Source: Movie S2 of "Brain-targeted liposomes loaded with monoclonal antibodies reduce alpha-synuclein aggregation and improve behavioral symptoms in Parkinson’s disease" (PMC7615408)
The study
The authors make liposomes of about 100 nm carrying transferrin on their surface ("BTL"), intended to deliver an antibody against alpha-synuclein to the brain in Parkinson's disease, and test them in cell models of the blood-brain barrier, in neurons and in mice.

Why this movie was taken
It belongs to the in-vitro barrier tests. Human iPSC-derived brain microvascular endothelial cells grow on a Transwell with 3 µm pores, held in a custom imaging chip; Cy5-labelled BTL are added to the upper side. Confocal z-stacks were taken over 20 h; playback is given as x0.5. On-screen labels: blue, BTL; green, ZO-1 (tight junctions). How ZO-1 was labelled for live imaging is not stated. The large square appears to be an xy plane and the strips at right and below side views through the stack, with yellow lines apparently marking the displayed plane. Which end of the side views is the upper side is not labelled. Scale bar 20 µm; no clock; frame interval not given.

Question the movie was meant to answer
Where is the liposome signal relative to the endothelial layer, and does its distribution through the depth of the stack change over time?

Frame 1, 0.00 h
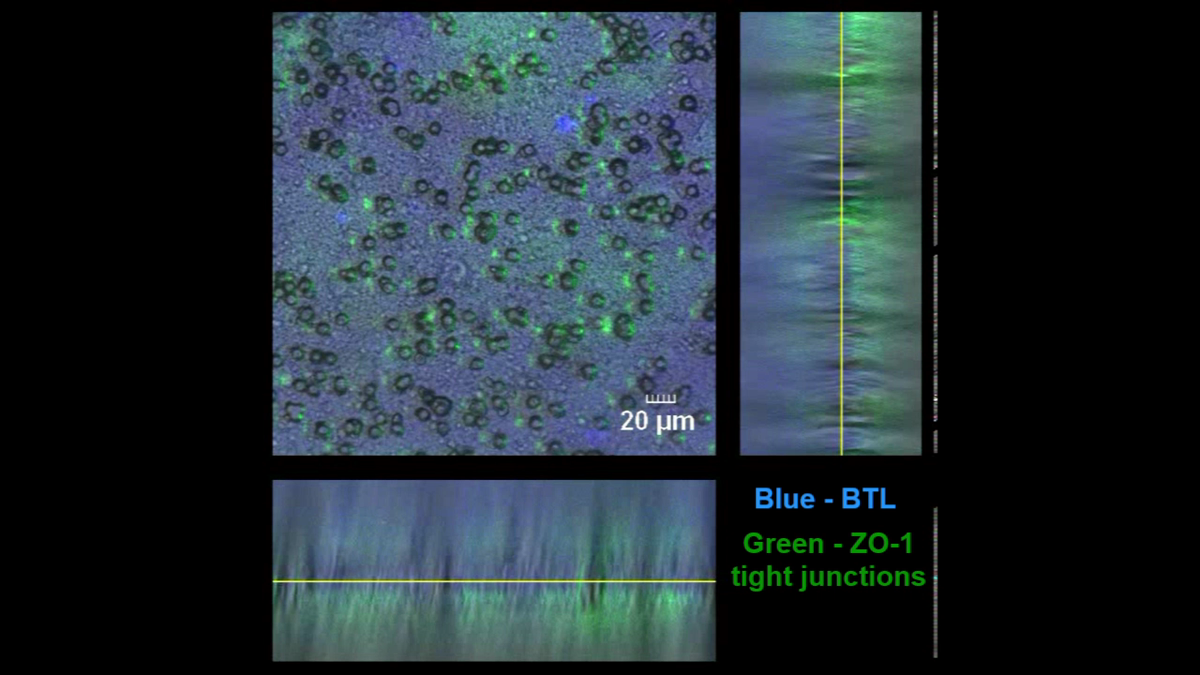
Brain microvascular endothelial cells form a barrier by sealing their borders with tight junctions, where ZO-1 anchors claudins and occludin to actin. An intact seal should exclude 100 nm liposomes from the paracellular route, leaving mainly transport through cells. In brain endothelium generally, transferrin receptors bind transferrin and internalise it in clathrin-coated vesicles; most receptors recycle, while some cargo may cross or reach lysosomes. Transferrin-coated BTL are meant to exploit this path, and the experiment asks whether their signal shifts across the cell layer and its porous support.

At this first time point, BTL and ZO-1 are already unevenly distributed in depth: the side views show diffuse BTL signal dominating one side of the displayed plane and ZO-1 signal stronger on the other, with overlap. The BTL-rich side is probably the loading compartment, though it is unlabelled and axial blur prevents assigning liposomes to cells. A few brighter BTL patches may be clusters or locally bound liposomes. ZO-1 appears as scattered spots, many beside dark rings, rather than a continuous junctional mesh, so this plane cannot establish that the barrier is sealed. The rings may be membrane pores, but many look wider than 3 µm, so defocus or rounded cells or debris remain possible.

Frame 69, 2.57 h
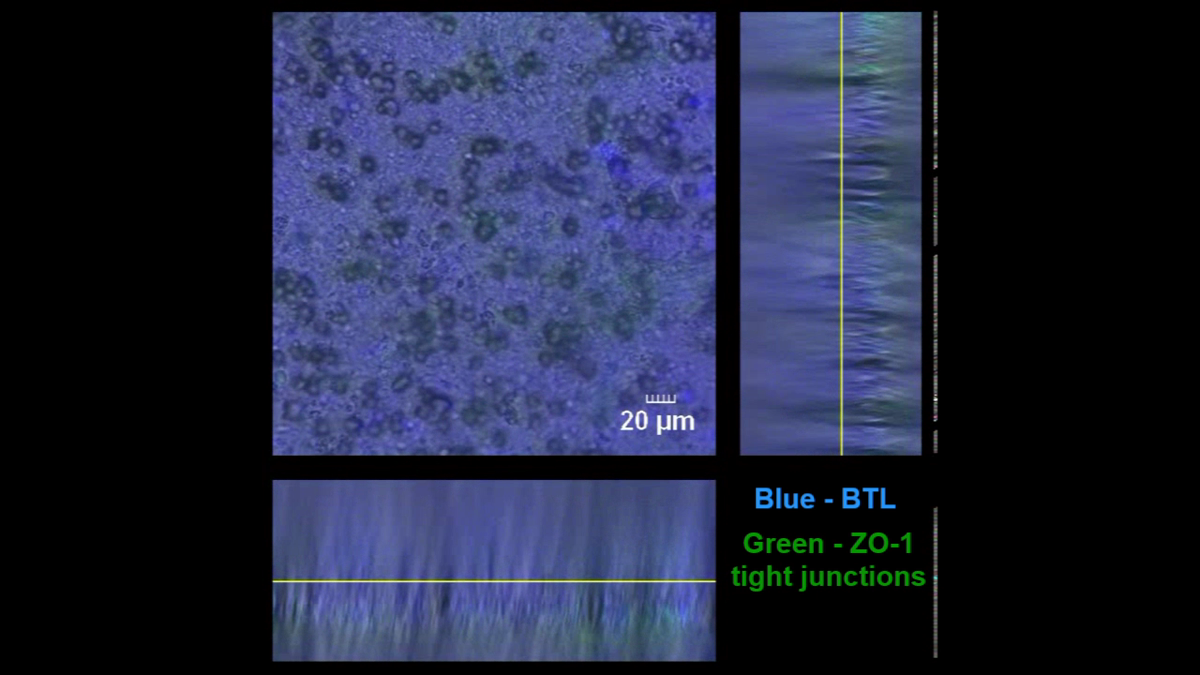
The liposome signal now pervades the layer that ZO-1 dominated at the start: BTL rise by more than half at the displayed plane and more than double at the far end, mostly within the first hour, against only about a fifth on the loading side. BTL have probably accumulated at or within the endothelium and its support, and some may already lie beyond it. Binding and endocytosis through transferrin receptors could load cells over hours, but so quick a rise at depth fits diffusion through pores or leakage between cells at least as well as transcytosis.

The streaked layer also moves about a tenth of the stack toward the far end by 1.8 h and the rings blur, so drift of the sample or focus carries BTL-rich space deeper and explains part of the rise. ZO-1 dims at all depths, to about a quarter at the displayed plane, which drift alone does not explain. Bleaching or label loss is as likely as junction breakdown. The rings stay put laterally, favouring membrane pores or attached structures over loose debris. A thin BTL streak crosses the loading side in one stack at about 1.4 h, as a drifting aggregate would leave. Brighter BTL patches come and go, with one near a ring cluster lasting from 1.8 h, probably aggregates or locally bound liposomes.

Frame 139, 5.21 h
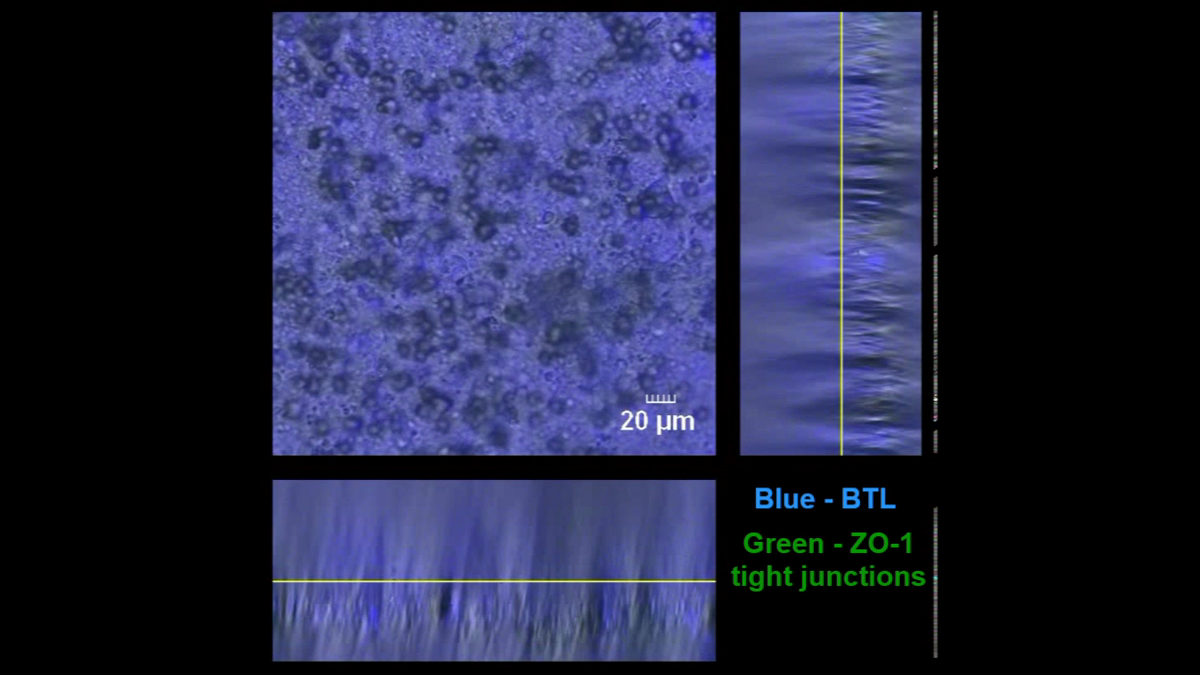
BTL build up more slowly around the endothelium and its support, gaining little more than a tenth at the displayed plane since 2.57 h, and by 5.2 h the side views show brighter local columns reaching through the streaked layer. The depth gradient has flattened: the far end holds about 85% of the loading-side signal, against about 40% at the start, without a clear front. The support still lies deep in the stack, so little of the space beyond it is sampled. Uneven receptor binding and uptake, liposomes collecting in pores, or leaks at weak spots could all give such columns, and axial blur lengthens them.

ZO-1 fades gradually at all depths until almost none is discernible. The movie can therefore no longer report on junctions, and the columns cannot be assigned to a route through or between cells.

The patch near the ring cluster that looked persistent is gone by about 3.9 h, while others appear briefly elsewhere, favouring mobile or weakly attached aggregates over stable uptake sites. Clusters of small rounded granules come into view beside several rings and hold their places; they could be cell vacuoles or blebs, or attached debris. A diffuse shadow develops over one group of rings from about 4.3 h, darkening the side view above it; it is probably a cell or debris out of focus, possibly a detaching cell.

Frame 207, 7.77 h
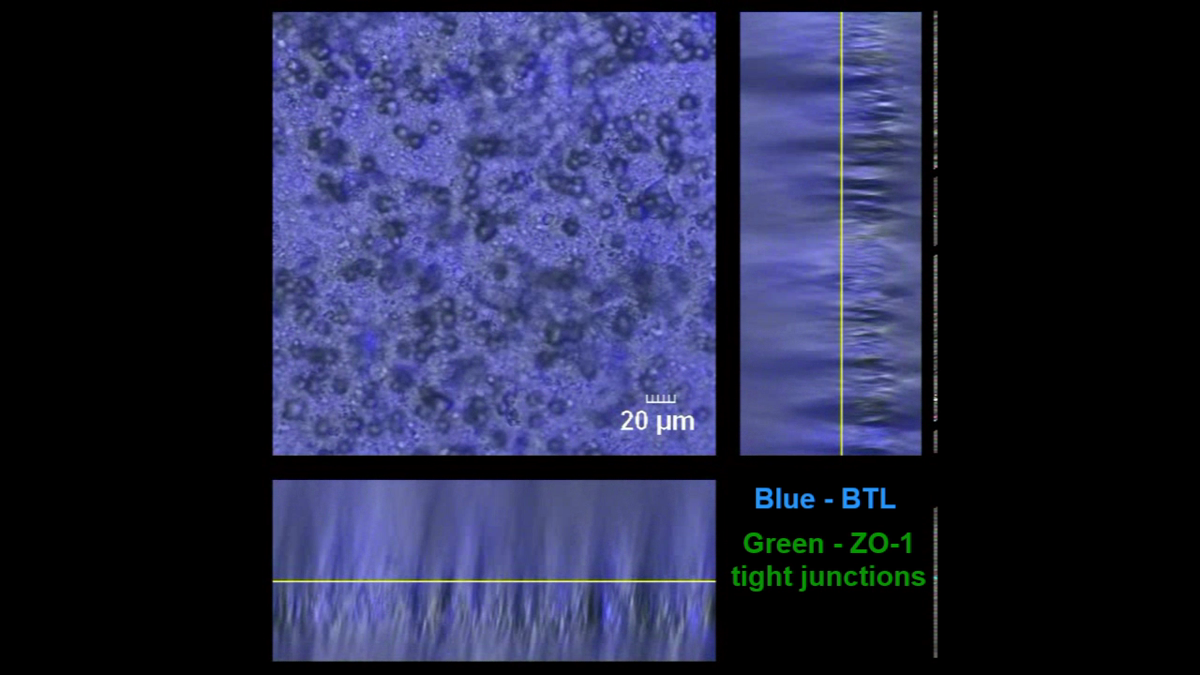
The liposome distribution has nearly reached a plateau: BTL still fill the endothelium and its support, peaking at the displayed plane and the far end around 7 h and easing slightly afterwards, with no front in the side views. At that peak the far end holds about nine tenths of the loading-side signal, although the support then lies at its deepest and probably fills much of that zone. Binding sites or pores may be saturated, or uptake may be balanced by recycling and release; a steady signal can hide continuing traffic, so this does not show that transport has stopped.

Local BTL columns persist but change in brightness and place, and one patch among the rings, clear from about 6.6 h, remains to 7.8 h while becoming more compact. It could be a cell gathering liposomes into endosomes, or an aggregate settling or shifting in focus; another patch of similar brightness lasts only one frame, so a short-lived aggregate is also plausible.

The diffuse shadow spreads sideways from about 6.1 h and partly clears by 7.8 h, as blur appears over other rings. That favours loose cells or debris drifting out of focus over lasting damage to the layer beneath. ZO-1 remains too weak to test the junctions.

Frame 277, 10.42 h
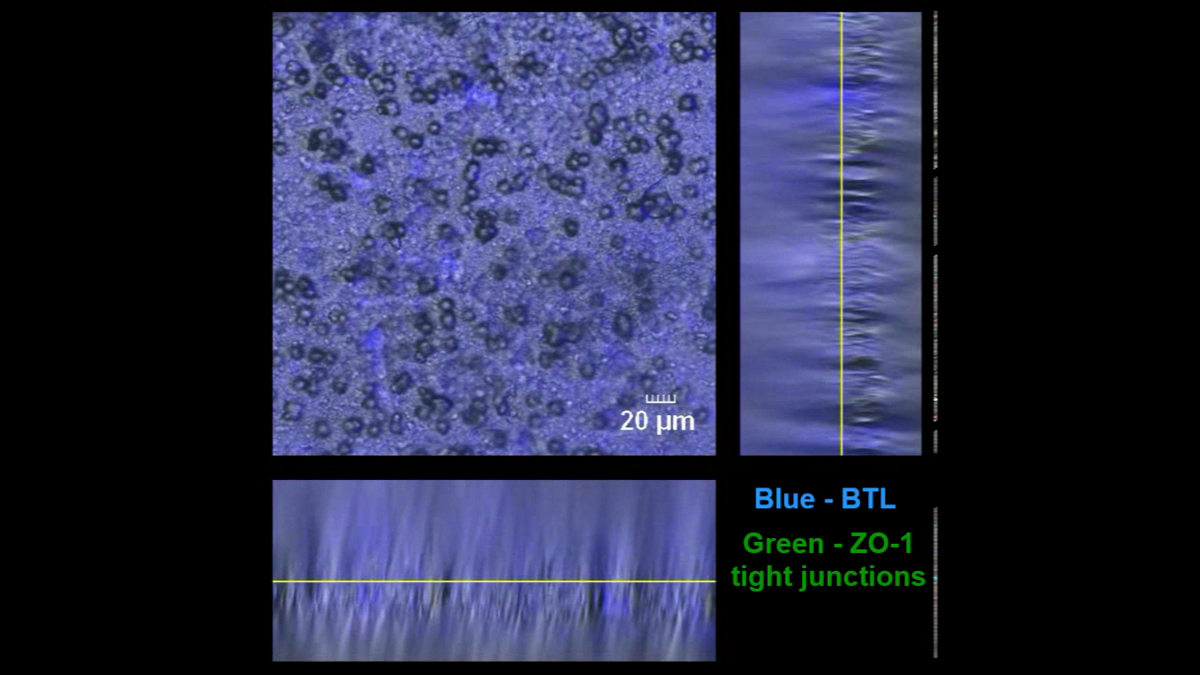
The cell layer and its support now hold several longer-lived liposome concentrations, while the BTL plateau breaks unevenly: the loading side stays level, the displayed plane loses about a tenth, and the far end starts to fade from about 9.3 h. The streaked layer drifts back toward the displayed plane and the rings sharpen over the same hours, so the deep loss probably reflects sampling more space beyond the support, not liposomes leaving the cells.

The patch among the rings, followed since 6.6 h, dims briefly at 8 h, then brightens and elongates. Another appears near the upper ring clusters at about 8.4 h and changes shape, its centre wandering some 10 µm while the rings stay put. A third brightens from about 9.3 h where weak BTL signal had gathered since about 5.2 h. Persistence fits cells carrying liposomes in endosomes or aggregates held on their surface better than free debris, but wandering of this kind does not establish cell migration.

In the side view, the signal matching the upper patch first spans the displayed plane into the streaked layer, then gathers at that plane and just to its loading side; with the drift, this is not evidence of crossing in either direction. The remaining shadow fades further without exposing a gap, and ZO-1 still cannot report junction integrity.

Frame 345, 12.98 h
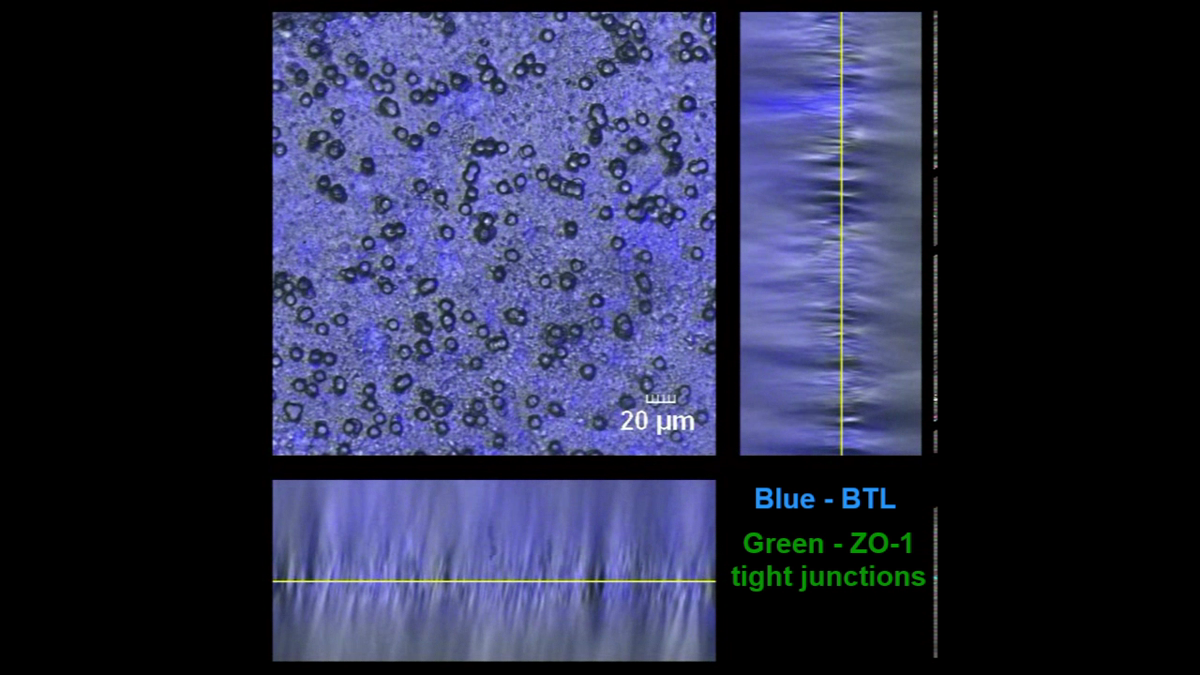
The liposomes now look more one-sided in depth: BTL signal strengthens by about a tenth on the probable loading side, while the far end, fading since about 9.3 h, loses another fifth. The streaked layer keeps drifting toward and past the displayed plane, bringing deeper space into view, so this need not mean liposomes retreated.

At about 11.5 h the drifting layer passes the depth it held at the start, which allows a fairer comparison: signal has about doubled beyond the layer but risen only about 40% on the loading side, with transmitted light about a fifth brighter. Some BTL have therefore probably built up at or beyond the support, by pores, leaks or transcytosis, although axial blur from a loaded layer could contribute.

The support is now in focus, and its single and fused rings, scattered at random with bright centres a few micrometres wide, fit track-etched pores. The earlier doubt over ring size probably reflected their dark rims and defocus.

The BTL concentration near the upper rings persists, its column running from the loading side to the layer and fading just past it, as expected if cells or a surface aggregate hold it there. Another broad patch emerges beside the right-hand rings from about 11.6 h. The shadow has largely cleared, exposing intact support but not testing the junctions.

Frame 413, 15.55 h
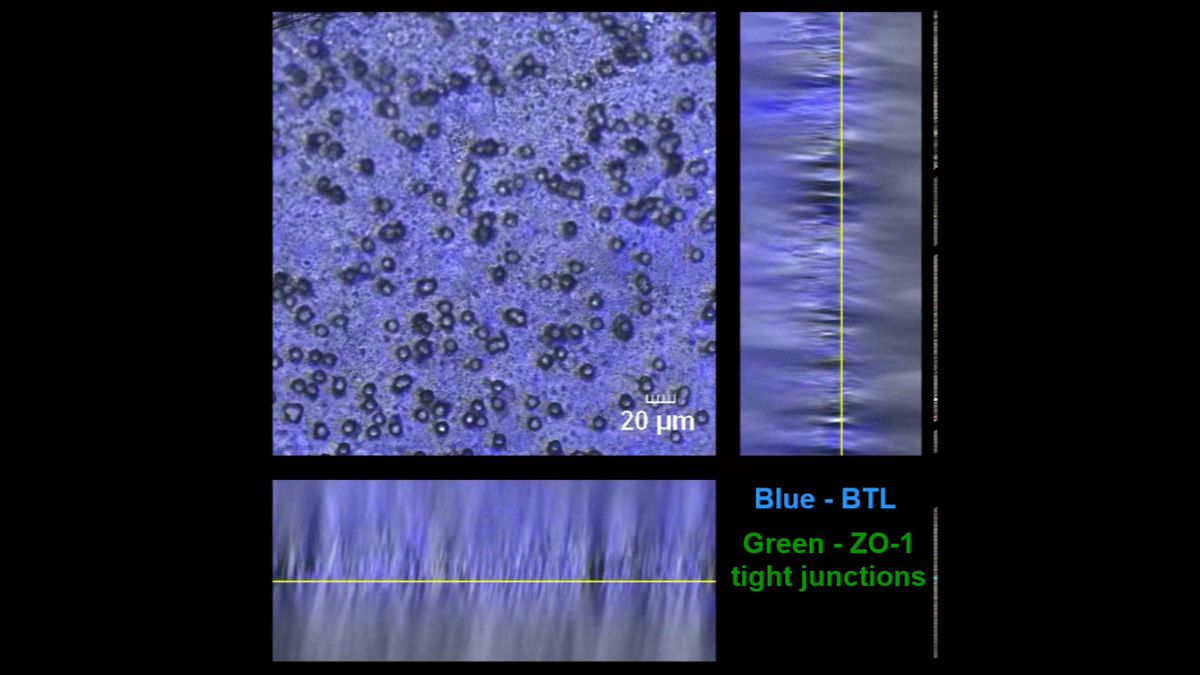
The liposome boundary stays with the cell layer and its support as they drift: the streaked layer slides toward the BTL-rich side until the displayed plane lies near its far edge, and the greyer zone beyond expands with it. That co-movement argues against a loss of detection at a fixed depth and fits a support-bound barrier to BTL, although scattering by the membrane or dilution of crossed liposomes could also keep the far side pale. It does not measure a transport rate.

The patch among the lower rings, followed since 6.6 h, vanishes abruptly at about 13.3 h, while the other patches keep their brightness across that step. Defocus would have dimmed them together, so a surface aggregate or a loaded cell probably detached or was swept away. The column near the upper rings persists but now ends closer to the loading side, as expected if cells or aggregates hold it on that face. The broad patch beside the right-hand rings fades gradually, probably largely because the layer leaves focus.

Pores blur unevenly, suggesting a slight tilt. Small dark spots, already present between the upper pores at about 13 h, become plentiful farther down by 15.5 h. They hold their places, which favours membrane texture or cell vacuoles over drifting debris. ZO-1 remains uninformative.

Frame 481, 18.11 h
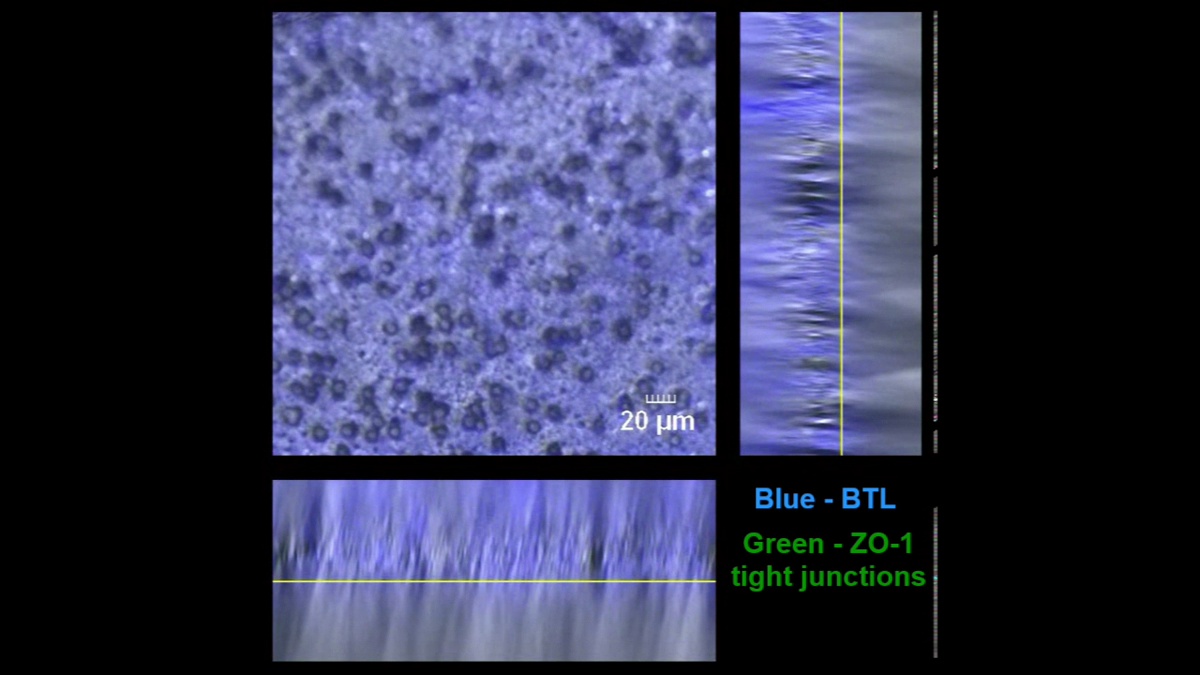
Liposomes remain concentrated on the probable loading side and around the endothelium and its support, with no visible front spreading beyond. As the support slides further toward the BTL-rich side, the BTL boundary follows it, and by 18.1 h signal falls abruptly near the displayed plane, now just past most of the streaked layer. This strengthens the case for a support-bound boundary. BTL signal still colours that plane, which could be liposomes emerging from pores or axial blur from the layer; the movie cannot separate them, and diluted BTL may have crossed unseen.

The BTL column near the upper rings persists on the loading side, favouring durable retention by cells or a surface aggregate over a passing cluster. Another column, visible lower in the side view at 16.8 h, does not last. Loading-side signal creeps up by a few per cent, but transmitted light brightens by at least as much, so this cannot be called renewed uptake.

Pores blur most in the upper half, supporting a tilt. That blur follows defocus and is not evidence of cell damage; ZO-1 still cannot test the junctions.

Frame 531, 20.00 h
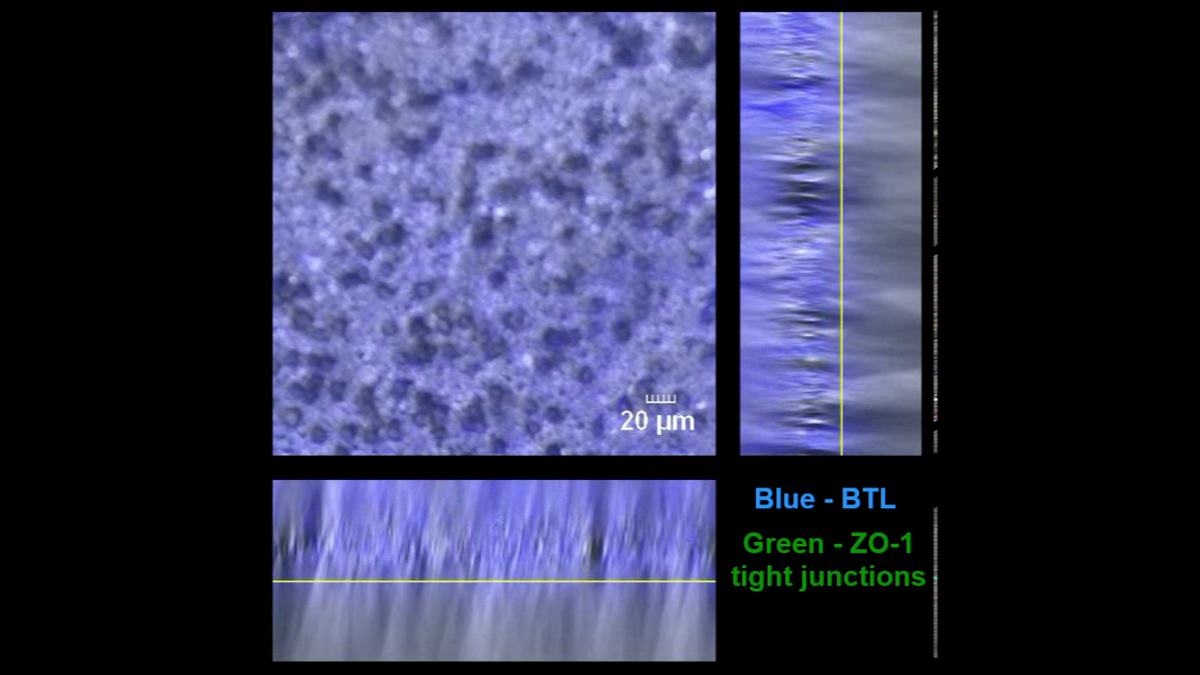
The liposomes end the 20 h concentrated on the probable loading side and around the endothelium and its support, with no front spreading beyond. The column near the upper rings persists on the loading side, so cells or a surface aggregate have probably held it for over eleven hours. Loading-side signal keeps rising, by about 5% since 18.11 h, but transmitted light brightens by a similar amount; a clearer light path or display is as likely as further uptake.

The support creeps slightly further toward the BTL-rich side and most pores blur. The visible BTL drop stays near the displayed plane, but general brightening pushes such an edge outward, and the share of signal just beyond the support barely changes. A support-bound boundary thus remains the best reading. Pale spots brightening between defocused pores are probably refracted light rather than uptake.

Overall, the movie shows BTL rising early at the barrier and, more weakly, beyond it, then keeping a similar profile around the drifting support. It neither demonstrates nor excludes transcytosis, because pores, leaks and axial blur could produce the deep signal, diluted BTL could escape detection, and ZO-1 faded too early to test the junctions.

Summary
Brain endothelial cells block paracellular passage with tight junctions anchored by ZO-1. In other work, their transferrin receptors internalise transferrin, release its iron in acidic endosomes and recycle (PMC6175443); BTL are designed to use this entry route.

At 0 h, BTL dominated one side of the displayed plane, probably the loading side, while ZO-1 appeared as scattered spots beside pores and as haze on the other side. BTL rose fast in the first hour, then slowly to a peak in the endothelium-support zone around 7 h, as ZO-1 faded almost completely. Far-end signal about tripled before fading from about 9.3 h, while the support drifted toward the BTL-rich side. Several BTL patches lasted hours; one vanished abruptly at about 13.3 h, while one near the upper pores lasted from 8.4 h to the end. From about 10.5 h loading-side signal rose by about a third, but transmitted light brightened similarly. By 18-20 h, BTL filled that side and the support, then dropped near the displayed plane. Binding, uptake, pore filling and leakage remain possible causes of the early accumulation.

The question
The movie answers this partly. BTL lie mainly on the probable loading side and around the endothelium with its support. Their depth distribution does change: the far end rises from about 40% of the loading-side signal at 0 h to about 85% at 5.21 h, then looks increasingly empty at 15.55 and 20.00 h. The support drifts deeper by about a tenth of the stack early and back by about a third later, which explains most of the later loss. When the support regains its starting depth at about 11.5 h, BTL beyond it has roughly doubled, against a 40% gain on the loading side. Some BTL therefore probably reached or passed the support, without a moving front; axial blur could contribute. Stacks come about every 14 min, too slow to follow single endosomes. ZO-1 shows no continuous junctional mesh and fades early, so position relative to individual cells, route and transcytosis remain unresolved.

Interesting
1. BTL concentrations persist for hours at fixed places: near the upper pores from 8.4 to 20 h, and among the lower pores from 6.6 h until a sudden loss at about 13.3 h. Cells with high uptake could retain BTL, as brain endothelium does with antibody-targeted liposomes (PMC9608573); surface aggregates, or cells that detach, are alternatives. Persistence and loss are fairly certain, their cause is not. Test with membrane, transferrin-receptor and LAMP1 labels, acid washing and excess free transferrin.

2. ZO-1 signal starts as spots beside pores and a deep haze, then falls to about a quarter at the displayed plane by 2.6 h. This could mean immature or disrupted junctions, or unbound label that bleaches or washes away. The fading is clear; junction loss is only a guess. Test with tagged endogenous ZO-1, unilluminated controls, TEER and dextran permeability.

3. A shadow develops from 4.3 h, spreads, and largely clears by 13 h. It could be a detaching cell, with low confidence; drifting debris is equally plausible. Test with nuclear and viability dyes, with and without BTL.

